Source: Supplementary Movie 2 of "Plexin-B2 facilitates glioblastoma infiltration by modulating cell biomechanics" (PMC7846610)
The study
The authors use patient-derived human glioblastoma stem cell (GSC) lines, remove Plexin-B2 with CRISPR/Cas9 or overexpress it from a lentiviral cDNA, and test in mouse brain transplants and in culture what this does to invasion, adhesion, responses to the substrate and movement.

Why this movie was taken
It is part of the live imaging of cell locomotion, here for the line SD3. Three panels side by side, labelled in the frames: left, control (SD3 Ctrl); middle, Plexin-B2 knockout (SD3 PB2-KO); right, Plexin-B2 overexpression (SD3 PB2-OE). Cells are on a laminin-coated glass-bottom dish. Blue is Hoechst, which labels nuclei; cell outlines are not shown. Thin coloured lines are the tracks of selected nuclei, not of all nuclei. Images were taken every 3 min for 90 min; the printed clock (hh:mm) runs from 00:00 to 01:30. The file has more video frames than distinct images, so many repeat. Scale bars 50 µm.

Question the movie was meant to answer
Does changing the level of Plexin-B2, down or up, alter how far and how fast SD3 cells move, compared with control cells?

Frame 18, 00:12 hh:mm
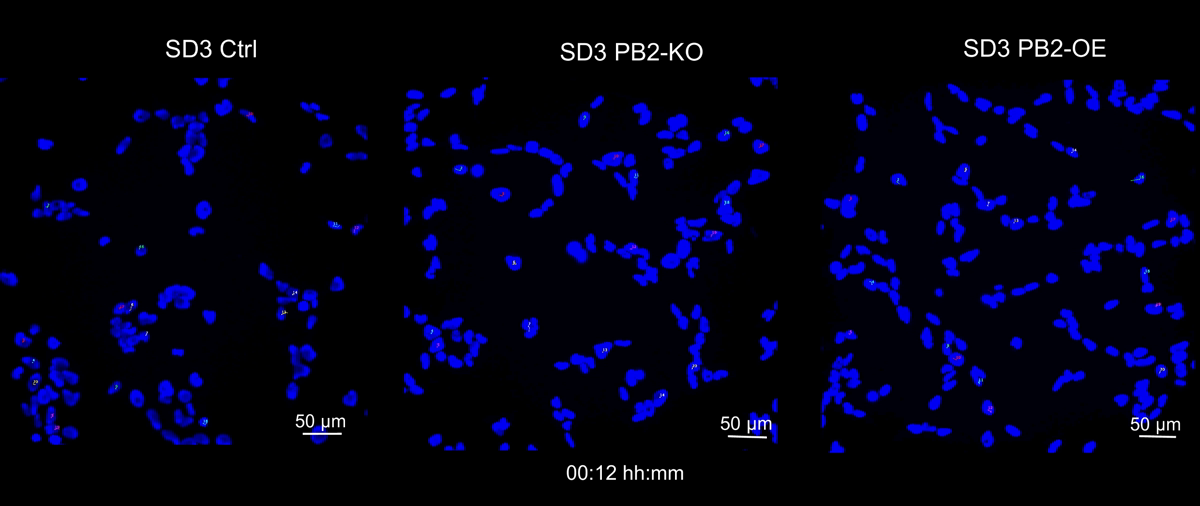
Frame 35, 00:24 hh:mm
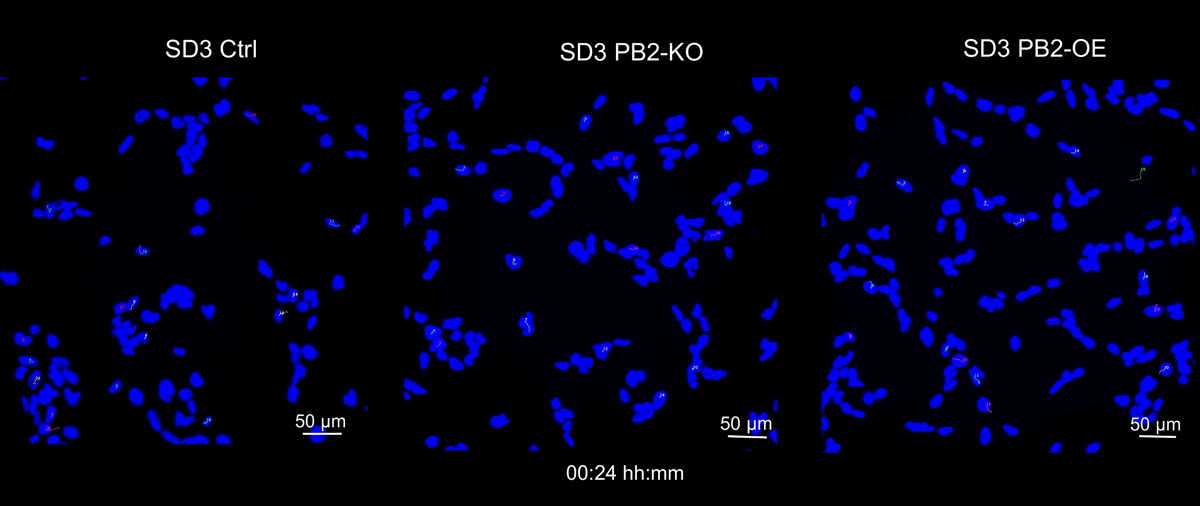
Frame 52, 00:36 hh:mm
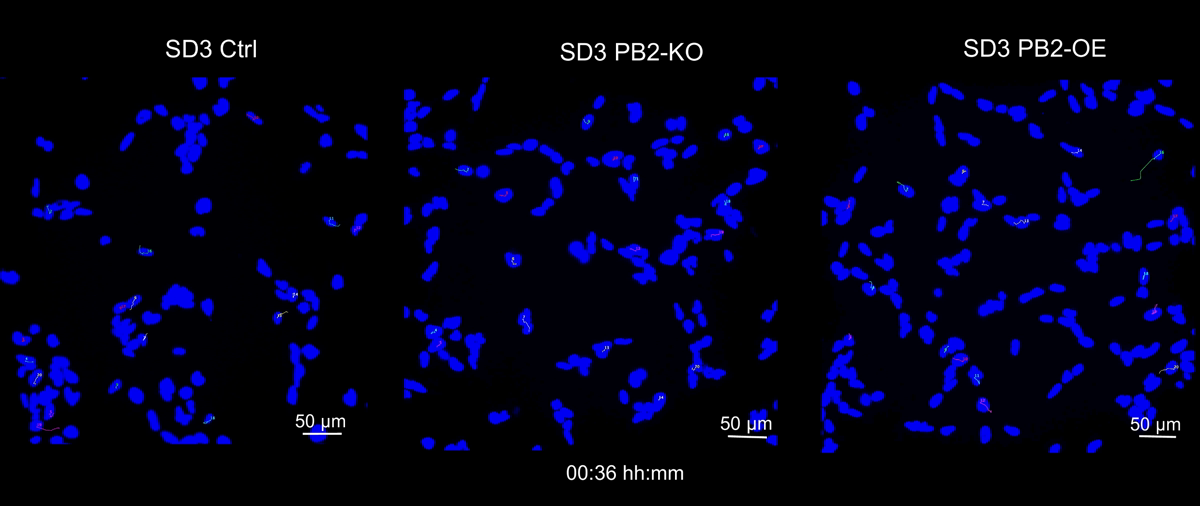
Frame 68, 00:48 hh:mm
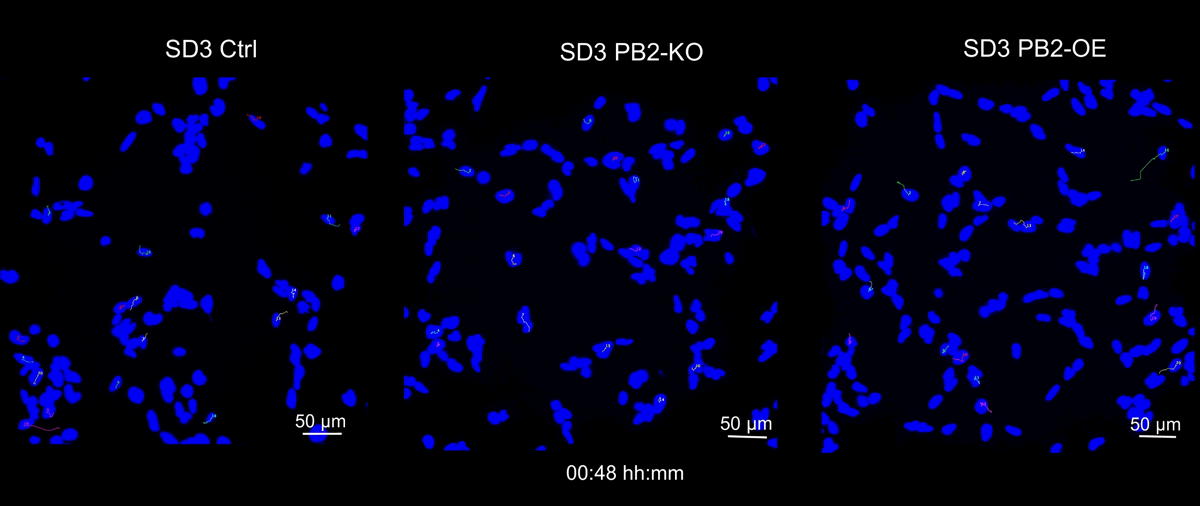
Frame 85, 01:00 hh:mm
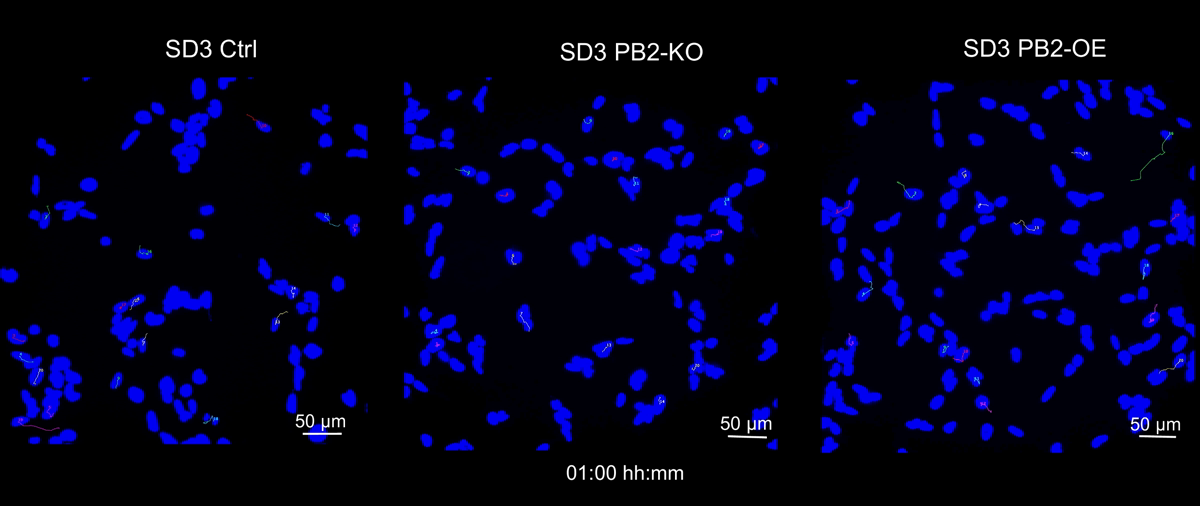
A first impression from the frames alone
A second cell follows a departing cell along nearly the same route. Seen: the tracked cell leaves the group and moves outward by very roughly 45 µm, reaching the field edge. An untracked nucleus in the clump behind it separates from that clump around 00:27-00:36. It then moves about 30-35 µm with a similar heading and ends over the first part of the leader's track, where the leader began. The notes describe only the leader. Established: cells can follow one another through adhesion, tension, or matrix and membrane left by the leader. Inference: excess Plexin-B2 may allow single-file streaming without fixed contact, so movement in this field would be partly collective. Distances are eye estimates against the scale bar.

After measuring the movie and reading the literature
Two tumour cells move along in tandem
In one field of brain-tumour cells making extra Plexin-B2, one nucleus (or two overlapping nuclei) moves in behind another and reaches its starting place, one of only two convincing pairs among 89 tracked nuclei, and the movie cannot show that one cell guides the other or that extra Plexin-B2 is the cause.

The tests that decide the claim first. Contact, tether or trail between the cells: cannot be tested, because this field has only a nuclear stain. Specificity for overexpression: came out against it. Path overlap better than chance: mixed, depending on tolerance.

The movement itself is real, for one pair in one field. The tracked nucleus travels 49 µm to the field edge. The large untracked blob detaches from its clump at about 00:21-00:27 and, from 30 to 90 min, moves 28 µm on almost the same heading. Two corrections: the leader is already separate at 00:00, and the follower only reaches the beginning of the leader's path, its distance falling from 37 to 4 µm, while the gap between the nuclei stays at 31-40 µm. This is tandem movement, not retracing. The blob may be one nucleus or two.

I tracked all nuclei in both Hoechst movies and compared them with rotated, mirrored and displacement-swapped tracks. At 8 µm the overexpression panel (89 tracks) has 2 follow-like pairs against 0.6-0.9 expected, not significant, with the claimed pair recovered. At 10-15 µm it has 4-9 against 1.15-2.1 (p 0.008-0.041, uncorrected), and this counts against pure coincidence. But the knockout shows an excess as well (3 against about 0.7 at 12 µm), SD2 shows none, and the SD3 control has too few moving cells to serve as a negative. Only 2 of the 6 pairs at 12 µm look like tandems by eye.

Other measurements also disagree. Against coupling in overexpression: no significant heading correlation and no in-line bias, and a nucleus about 100 µm away takes the same heading without a leader. For it: SD2 membrane stills show overexpressing cells in end-to-end strings. Neighbours at the lower right edge share part of the motion, although the panel does not drift.

The paper plots single-nucleus distances only. It reports streams for knockout cells, and lower aggregation for SD3 overexpression, opposite to the proposed cause. The nearest opened work is contact following locomotion and leader trails, both with direct evidence missing here.

Best reading (inference): coincidence with shared local motion, about 58%; coupling not specific to overexpression, about 35%. What is seen is one tandem; why it occurs is untested. Membrane and laminin imaging over many fields per condition would decide.

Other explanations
1. Local coupling by contact, process or tension, not specific to overexpression, about 35%. For: constant gap, second convincing tandem, excess at 10-15 µm in OE and at 10-12 µm in KO (3 against 0.5-0.75, p 0.017-0.05), KO neighbour heading correlation 0.38, p 0.016; SD2 CellMask stills show OE cells joined in end-to-end strings and thin processes in Ctrl and KO. Against: no excess at strict tolerance or in SD2; no unique delay. 2. Excess Plexin-B2 causes single-file streaming, about 3%. For: the SD3 OE excess and absence in SD3 Ctrl (0 pairs at 12 µm). Against: Ctrl has only 14 movers of 65 (about 0.1-0.2 pairs expected), so it is not a usable negative; the KO has the excess too; SD2 OE does not; no in-line bias. 3. Trail of matrix or membrane left by the leader, about 3%: the follower reaches only the start of the path, at the end. 4. Stage drift or passive local flow, about 1%: panel median -0.8, +0.2 µm/h, but the lower-right quadrant (17 tracks) has median +3.4, -9.4 and five tracks at the lower right edge +17.6, -3.8 µm/h; others nearby go other ways. 5. Change of overlap mistaken for movement: rejected (area steady); one or two nuclei stays open.

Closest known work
Nearest opened: PMC7213982 (passages), single-file tail-following, 'contact following locomotion', in Dictyostelium, with contact duration measured, and stated to be reported in mammalian cells. Same kind of behaviour; here no contact is visible. PMC9091308 (passages): breast cancer cells follow hyaluronan/vesicle trails of leaders; same idea, with trail imaging and enzymatic removal. PMC13287651 (passages): dense glioblastoma cultures align in parallel or antiparallel streams; differs in density and method. PMC7846610 (source, opened): streams in knockout, not overexpression. PMC8517024 (passages): Plexin-B2 and collective stem-cell mechanics; no follower pairs in the passages read. Not opened, abstracts only: PMC7244185 (glioma flocks and streams, model), PMC3367809 (follow-the-leader chains, model). What is left as new: one unproven tandem example in SD3 cells; no new mechanism.

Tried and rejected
Whole-field drift. Changing nuclear overlap as the source of the motion. Step-speed lag as proof of following: equal peaks at 0 and 18 min. Excess at 10-15 µm as proof of OE streaming: also in KO, four of six OE pairs fail inspection. SD3 control as a negative: too few movers. Membrane movies as a test of tethers in this pair: other fields, viewed only. My tracking also shows SD3 OE nuclei moving further than control in this field (median net 16.7 against 7.9 µm), which raises the number of chance pairs and is one reason to compare each panel only with its own controls.

